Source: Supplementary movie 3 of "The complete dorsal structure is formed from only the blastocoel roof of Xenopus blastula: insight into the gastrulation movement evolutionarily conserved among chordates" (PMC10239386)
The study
The authors cut away or isolate defined regions of Xenopus laevis embryos at blastula or early gastrula stage and let the remaining or isolated tissue develop, to test which regions are needed to build dorsal body structures.

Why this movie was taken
It follows the dorsal one-third of the marginal zone (the equatorial belt), cut from an early gastrula and cultured alone in 1x Barth's solution. The explant consists of two to three cell layers of inner tissue plus the overlying ectoderm. The operation is the only treatment described; no fluorescent marker is described for this explant, and the frames show natural colour. Single panel, one explant on a blue background. Culture was followed up to the tailbud-equivalent stage. Frame interval, total duration and scale are not given; no clock or scale bar is visible in the frames supplied.

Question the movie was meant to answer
How do the shape and surface of this isolated piece change over time, and what, if anything, does it form by itself?

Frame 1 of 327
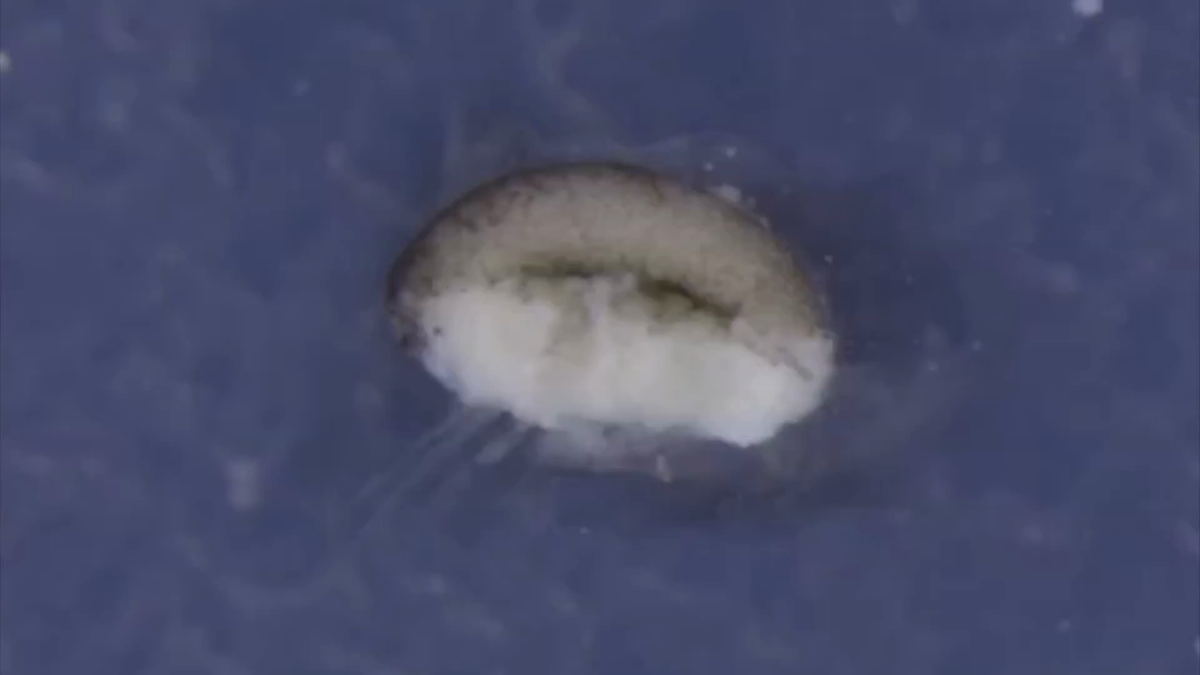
This is the dorsal third of an early Xenopus gastrula's marginal zone, the region containing Spemann's organizer, cut free with its overlying ectoderm. In the intact embryo, the deep dorsal cells involute and become prechordal and chordal mesoderm. They secrete BMP and Wnt antagonists that promote neural fate in nearby ectoderm, and the chordal cells and prospective neural cells intercalate toward the midline, narrowing and lengthening the tissue (convergent extension). Isolation removes the ventral and lateral marginal zone, most of the vegetal mass and the rest of the ectoderm, so the movie asks how much shaping and patterning this piece can do alone.

The explant is still a short, broad dome with no visible axis. Its outer epithelium carries maternal melanin and forms a smooth, curved cap, while pale, yolk-rich cells lie exposed along a ragged face, so the wound has not closed. The cap's curvature may partly reflect the embryo's original contour, and partly the epithelium beginning to curl around the deep tissue. The dark line where the two tissues meet is probably the early blastopore groove, lined by bottle cells that concentrate pigment: the blastopores of operated embryos filmed in the same study look much the same. If so, some of the pale tissue is vegetal endoderm, and the piece's long dimension, parallel to the groove, is mediolateral. A folded cut edge is still possible. Loose material beside the pale face is probably yolk and debris from damaged cells.

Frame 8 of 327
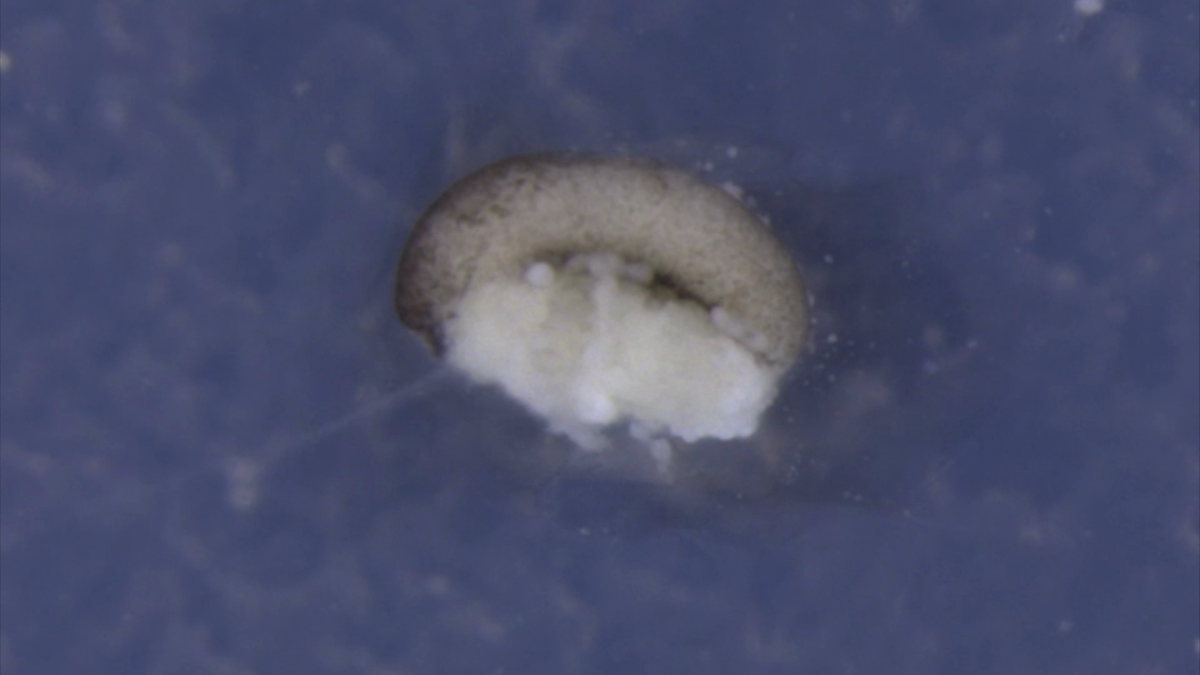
The explant is rounding up as its ectoderm curls around the deep tissue. Both ends of the pigmented epithelium bend inward and now flank the pale face, which has become clearly narrower, while the whole piece has shortened only modestly along its long dimension. The change is gradual, which fits early wound closure. In other Xenopus explants, actomyosin tension at the cut edge and cohesion among the deep cells draw the epithelium over exposed inner cells; here the same forces are probably at work, though a slight tilt could add to the apparent narrowing.

The exposed deep cells are not yet sealed in. Their surface grows bumpier, with rounded pale cells standing out along the groove and at the ragged margin, where some loosen, probably damaged cells losing adhesion. The groove persists, partly hidden by these cells, so its origin remains open. No outgrowth or lengthening axis has appeared, so this narrowing is better read as rounding than as convergent extension.

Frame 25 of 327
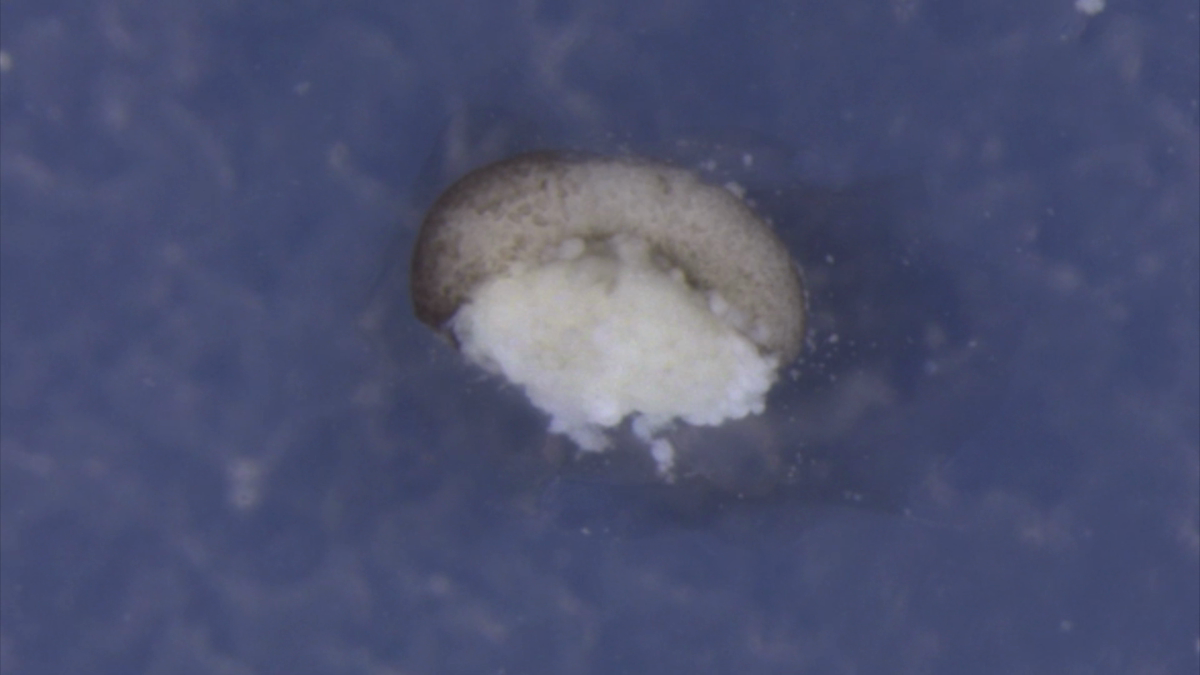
The deep tissue is consolidating into a more coherent mass while the explant continues slow compaction. The fissures that divided the pale face have smoothed over, and its yolky cells now form a fuller, more continuous surface pressed up against the pigmented epithelium. This fits loosened deep cells re-adhering and shifting against one another, probably through cadherin-based contacts, with tissue surface tension rounding the piece.

The explant shortens slightly, mostly as its darker end draws inward, but the pale face does not shrink. The ectoderm has therefore made little visible progress in covering it, and wound closure has slowed or paused. The dark groove fades gradually as pale cells fill or overhang it; slight rolling of the piece could also hide it, so bottle cells are neither shown nor excluded.

Clumps at the ragged margin remain attached and uncovered. No elongation is visible, so either convergent extension has not begun or it is still too slight to reshape the whole piece.

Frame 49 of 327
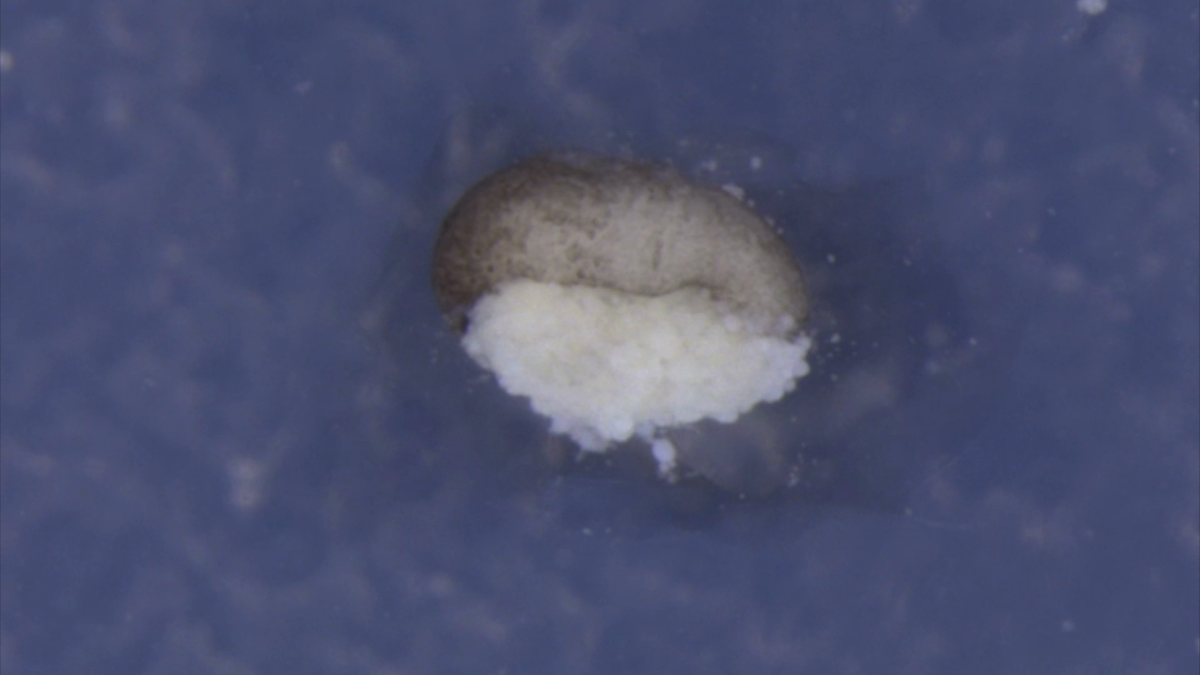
The pigmented sheet is advancing over the yolky tissue as a coherent margin, or the whole explant is rolling to bring more of it into view. The arched boundary flattens into a crisp, nearly straight edge, and the exposed yolky face becomes shallower, hardly at first and quicker late in the interval. If the dark groove was the blastopore, this edge is its dorsal lip moving over vegetal endoderm, as the lip does in an operated embryo filmed in the same study. Spreading of a wound edge is the alternative.

A dark fleck in the epithelium travels toward the yolky tissue about as far as the margin does, while more pigmented surface appears behind it. The sheet is therefore shifting as a whole, not merely stretching at its edge. Rolling probably contributes, so true coverage may be smaller than it looks.

The groove is largely closed or hidden, leaving a shallow notch. Pale cells beside it may have moved beneath the margin, but involution is not demonstrated. The ragged outer edge remains bare. The piece also shortens by about 5% along the direction of the edge, mainly at its darker end. That could be further compaction, or the convergent thickening that the marginal zone shows before involution (PMC9064293). No axis has lengthened.

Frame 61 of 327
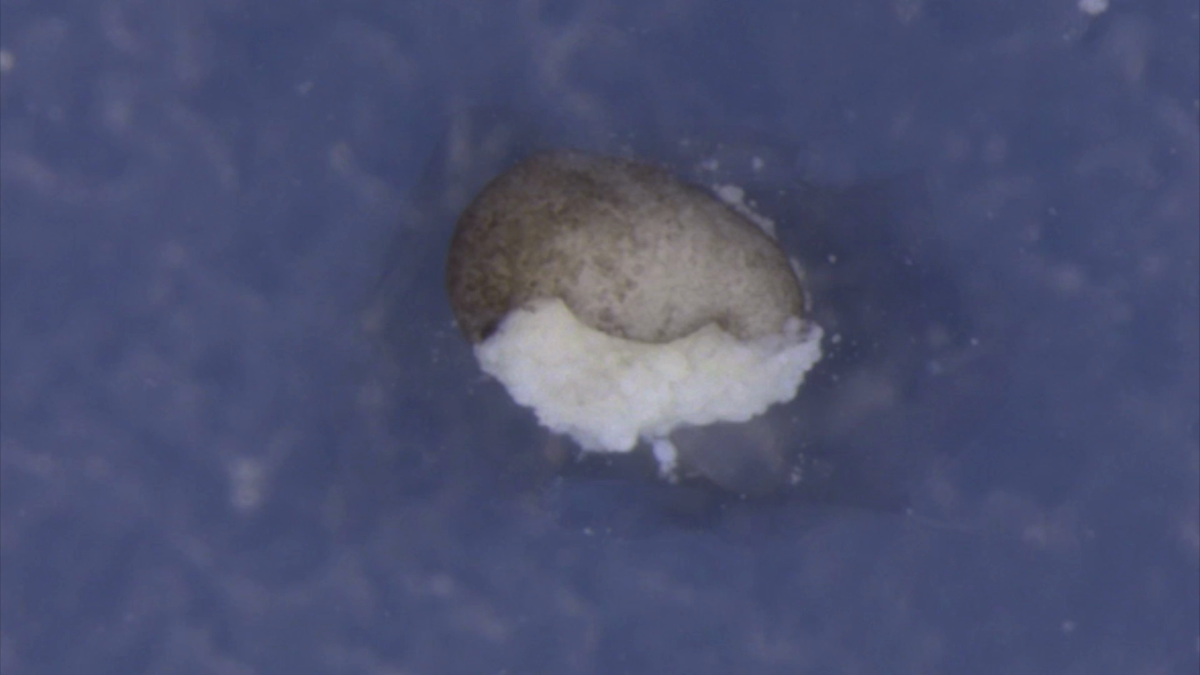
The ectoderm keeps advancing over the deep tissue, now unevenly. The middle of its margin pushes out steadily as a rounded lobe, while the flanks lag, leaving a peak of yolky cells on the darker side and a notch on the other. The exposed face becomes much shallower, yet its ragged outer edge and attached clump stay almost fixed. Simple rigid rolling therefore explains this less well than it did before, though local tilting could still contribute.

Pigment speckles and the dark fleck travel with the sheet, and the fleck also draws closer to the margin. The intervening surface is thus shortening, curving out of view, or turning under the edge. The last would resemble involution around a lip, but no cells can be followed inside. Epithelial spreading, or deep-cell rearrangement pushing the sheet outward, could also form the lobe.

The darker end draws in slightly, so the explant is still compacting overall; no axis extends from it, and closure remains incomplete.

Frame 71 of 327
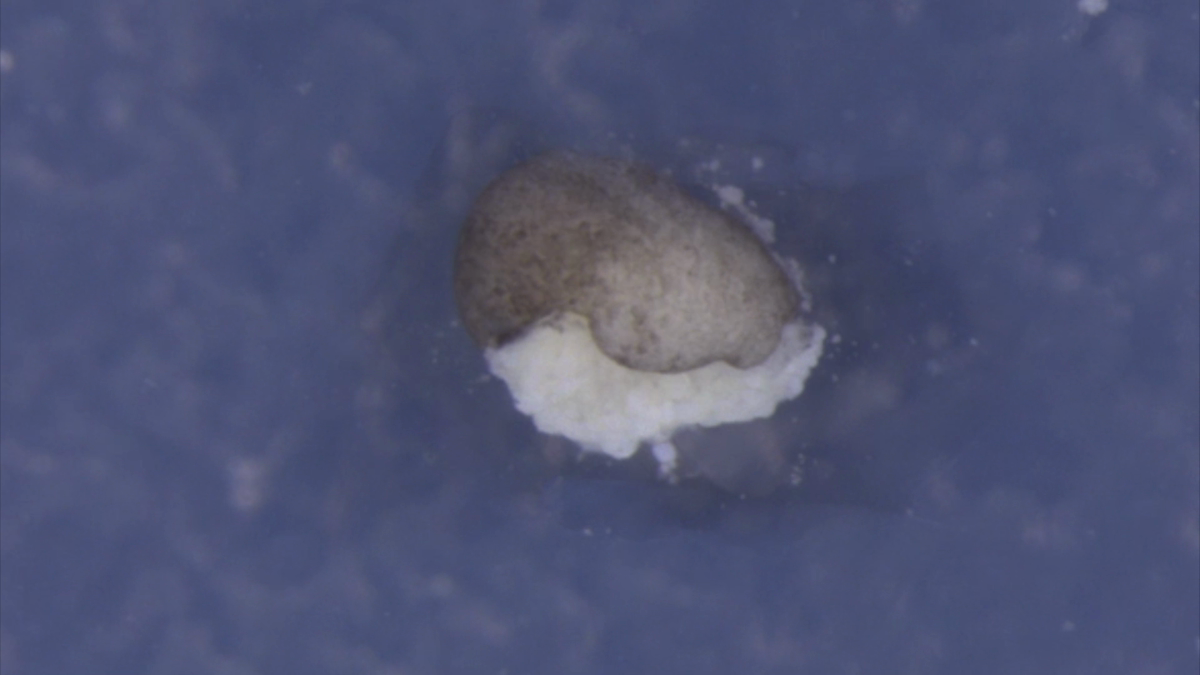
The pigmented surface now appears to turn under the advancing edge. The dark fleck that had been closing on the margin reaches it and disappears within the first half of the interval, and a second group of pigment specks behind it moves up toward the same edge. The yolky outer border moves much less than the margin, so rigid rolling of the whole piece explains this poorly. The behaviour resembles involution around the dorsal blastopore lip. Local curling of the sheet would look the same from outside, and no cell can be followed within.

The lightly pigmented half keeps pushing forward while the darker half lags, so the piece bends into a bean shape. The central lobe becomes steeper-sided next to the persistent yolky peak, and the flank that lagged on the paler side catches up as a second rounded bulge, making the notch between them shallower. The opposite contour of this half flattens and draws away from the debris beside it, so local tissue is moving as a body.

The piece keeps narrowing parallel to the margin while the lobe advances across it. Mediolateral convergence with extension toward the yolk would do this, but compaction, tilting or unequal tension could too. The darker end draws in slightly, and its dark corner shrinks, probably curling under.

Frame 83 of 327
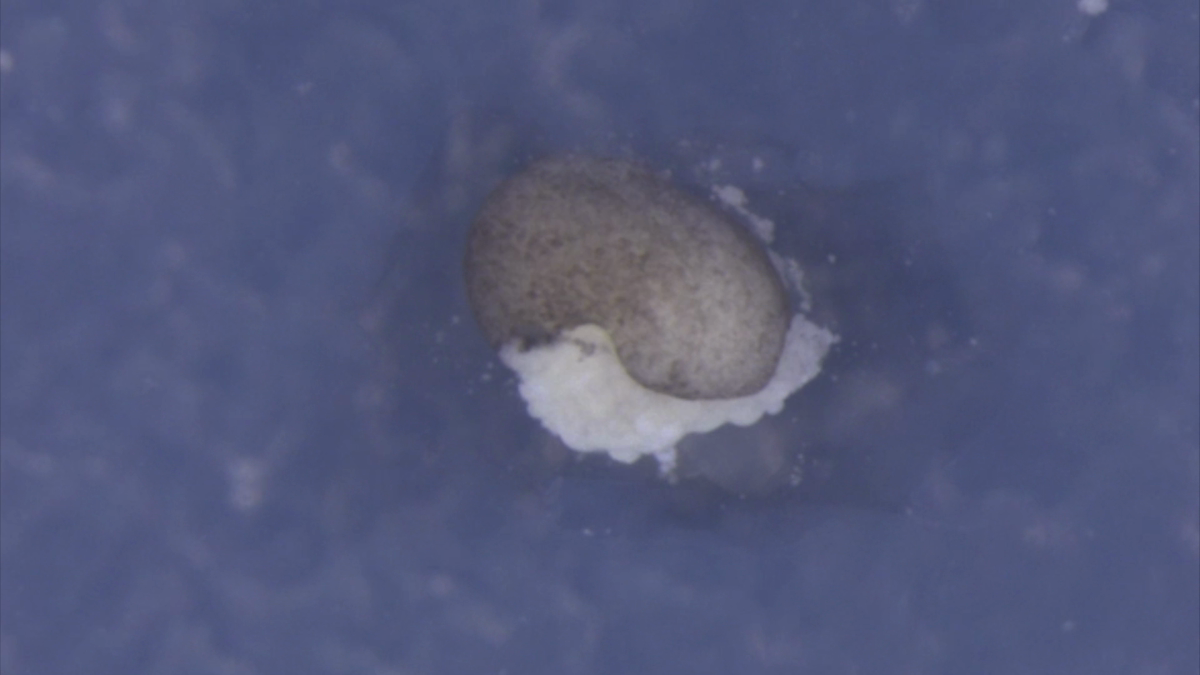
The lighter half of the explant becomes a single smooth lobe and continues over the yolky tissue. Its second bulge merges with the central one early in the interval, erasing the notch, while the leading margin moves steadily forward. Tension along a continuous edge could smooth it this way, though deep tissue filling out beneath would look similar.

The second group of pigment specks keeps closing on the edge, mostly early in the interval, and then advances with it at a nearly constant distance. Surface is thus still turning or curving under at first, as at a blastopore lip, and then this slows while the lobe moves forward more as a unit. The lobe's outer side retracts, leaving more of the yolky flap exposed. Part of the yolky tissue is left outside as a skirt, perhaps held by the dish, rather than enclosed.

On the lagging side, the yolky peak narrows to a curved tongue with pigment specks, probably pigmented cells or fragments from the adjacent edge. The darker ectoderm looks lighter and more uniform; part of this is a brighter exposure of the whole field, and the rest could reflect spreading or reorientation. The body is at its most compact so far, with no axis.

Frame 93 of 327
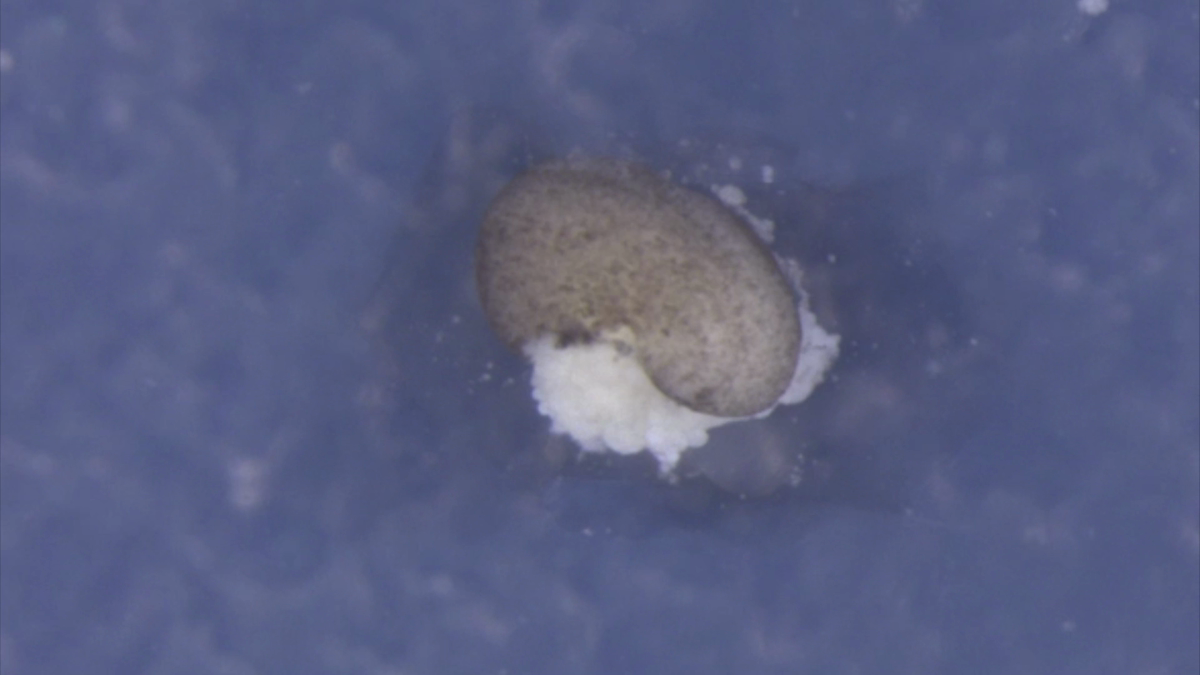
The lighter lobe is advancing lengthwise across the yolky skirt as well as over it, the first plausible hint of directed extension. Its tip almost reaches the skirt's outer edge, leaving a main mound on the lagging side and a small remnant beyond the lobe, joined by a thin strip. The pigment fleck moves obliquely toward the tip, farther than the lobe's far side does, so surface there is probably compressing or turning out of view.

The darker end shifts the same way, so much of the advance is displacement or slow turning, and the whole body gains little length. Convergent extension of the deep mesoderm or neural tissue could contribute but is not shown.

The mound's flank beside the darker end now draws inward and grows bumpier, suggesting compaction, traction from the moving body or cell loss. The yolky tongue shrinks as pigmented surface closes around it, while dark pigment concentrates along the lagging edge, perhaps through apical contraction or folding. Enclosure remains incomplete.

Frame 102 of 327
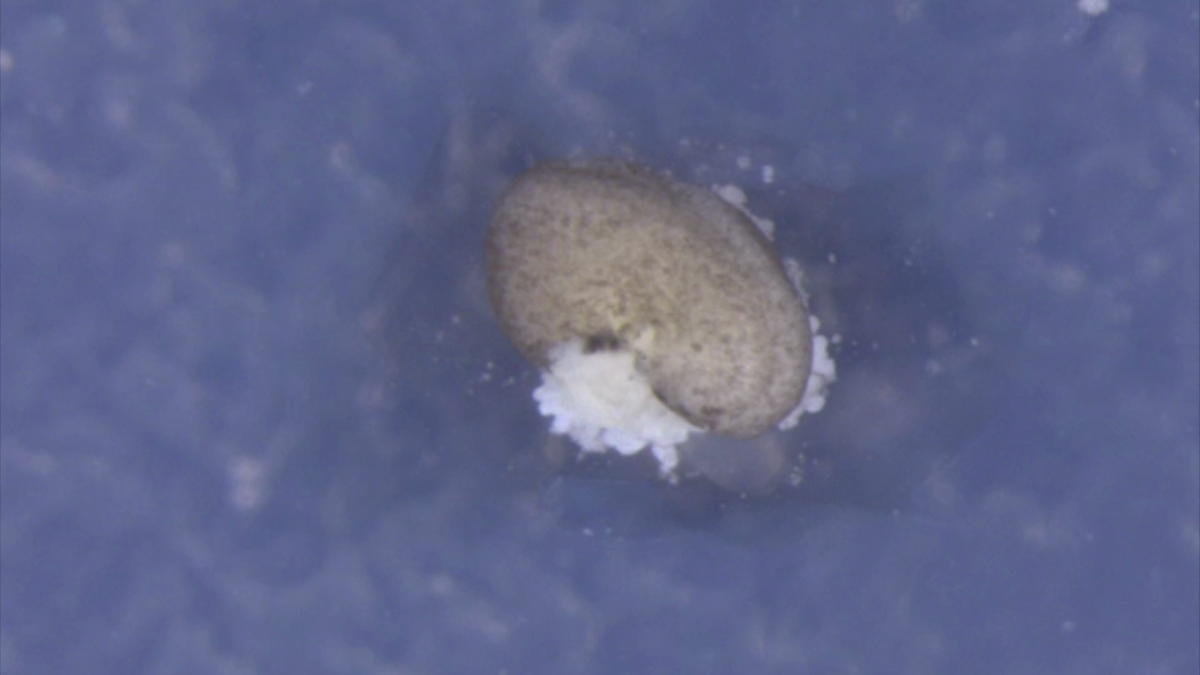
The pigmented body keeps advancing lengthwise, and its tip now passes the outer edge of the yolky skirt, covering or breaking the thin strip that joined the two remnants. The motion is steady, and the pigment fleck moves with the tip. The darker end follows by a shorter distance, so the body gains a little length beyond simple displacement. This modestly strengthens the case for early convergent extension, but the gain is small enough that unbending or tilting could also produce it.

Most of the mound's outer edge stays in place, yet it separates into distinct rounded cells, as does the remnant beside the lobe. Deep cells left outside are probably losing adhesion there, while the shrinking mound is partly overridden or drawn in by the body.

On the lagging edge, the dark pigment gathers from a streak into a compact spot and shifts toward the lobe beside the shrinking yolky tongue. Local apical contraction or folding fits this, but neither is resolved, and the wound remains open.

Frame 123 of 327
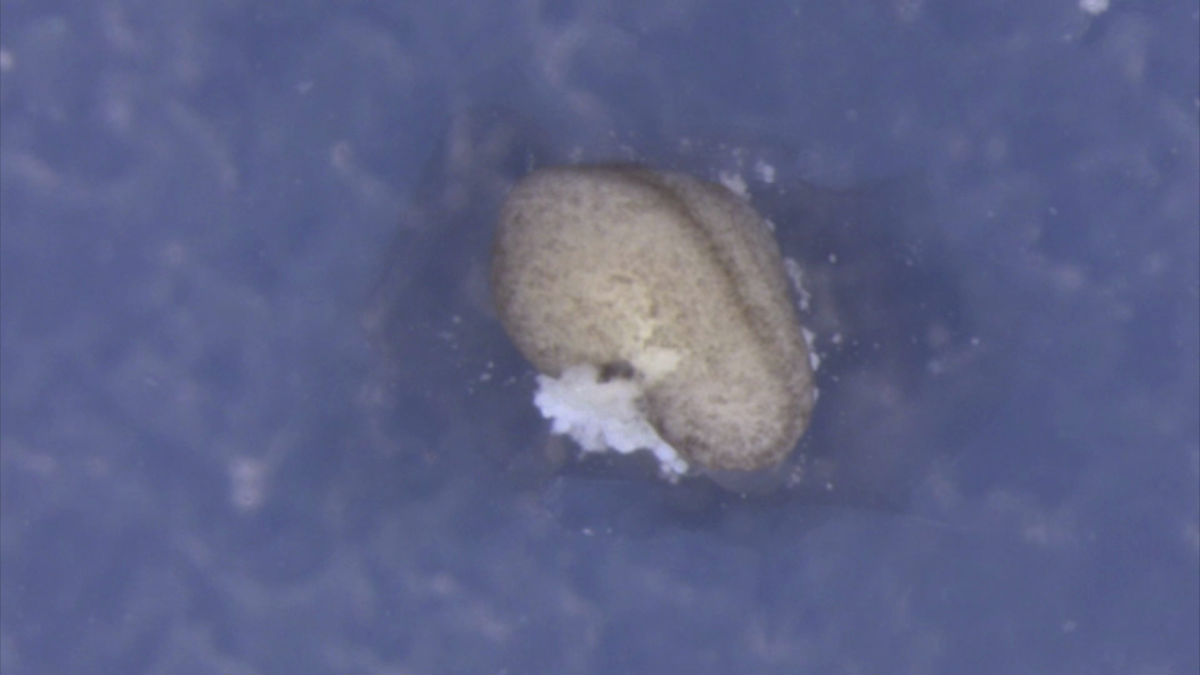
The ectoderm is forming a sharp longitudinal furrow on the side away from the yolky mound, the first clear sign of organised surface morphogenesis. The furrow starts as a faint band and darkens steadily in nearly the same place, running from the darker end toward the lobe and fading before its tip. In intact Xenopus neurulae, convergent extension is followed by apical constriction across the neural plate (PMC9340557), which gathers pigment along bending tissue. An operated embryo filmed in the same study forms a very similar dark line along the dorsal lobe that had advanced over its yolk. A neural response to organizer signals is therefore probable here, though this could be the edge of a neural fold, or passive buckling over reshaping mesoderm. Paired folds are not evident.

The lobe's tip also advances while the darker end shifts little, so the body gains about 4% in length along the furrow's direction. It widens by a similar fraction, so this gain alone does not show convergent extension; spreading, unrolling or turning would also fit. The outer mound shrinks, but the pale patch beside the pigment spot enlarges, so the earlier narrowing of that yolky tongue was not steady closure.

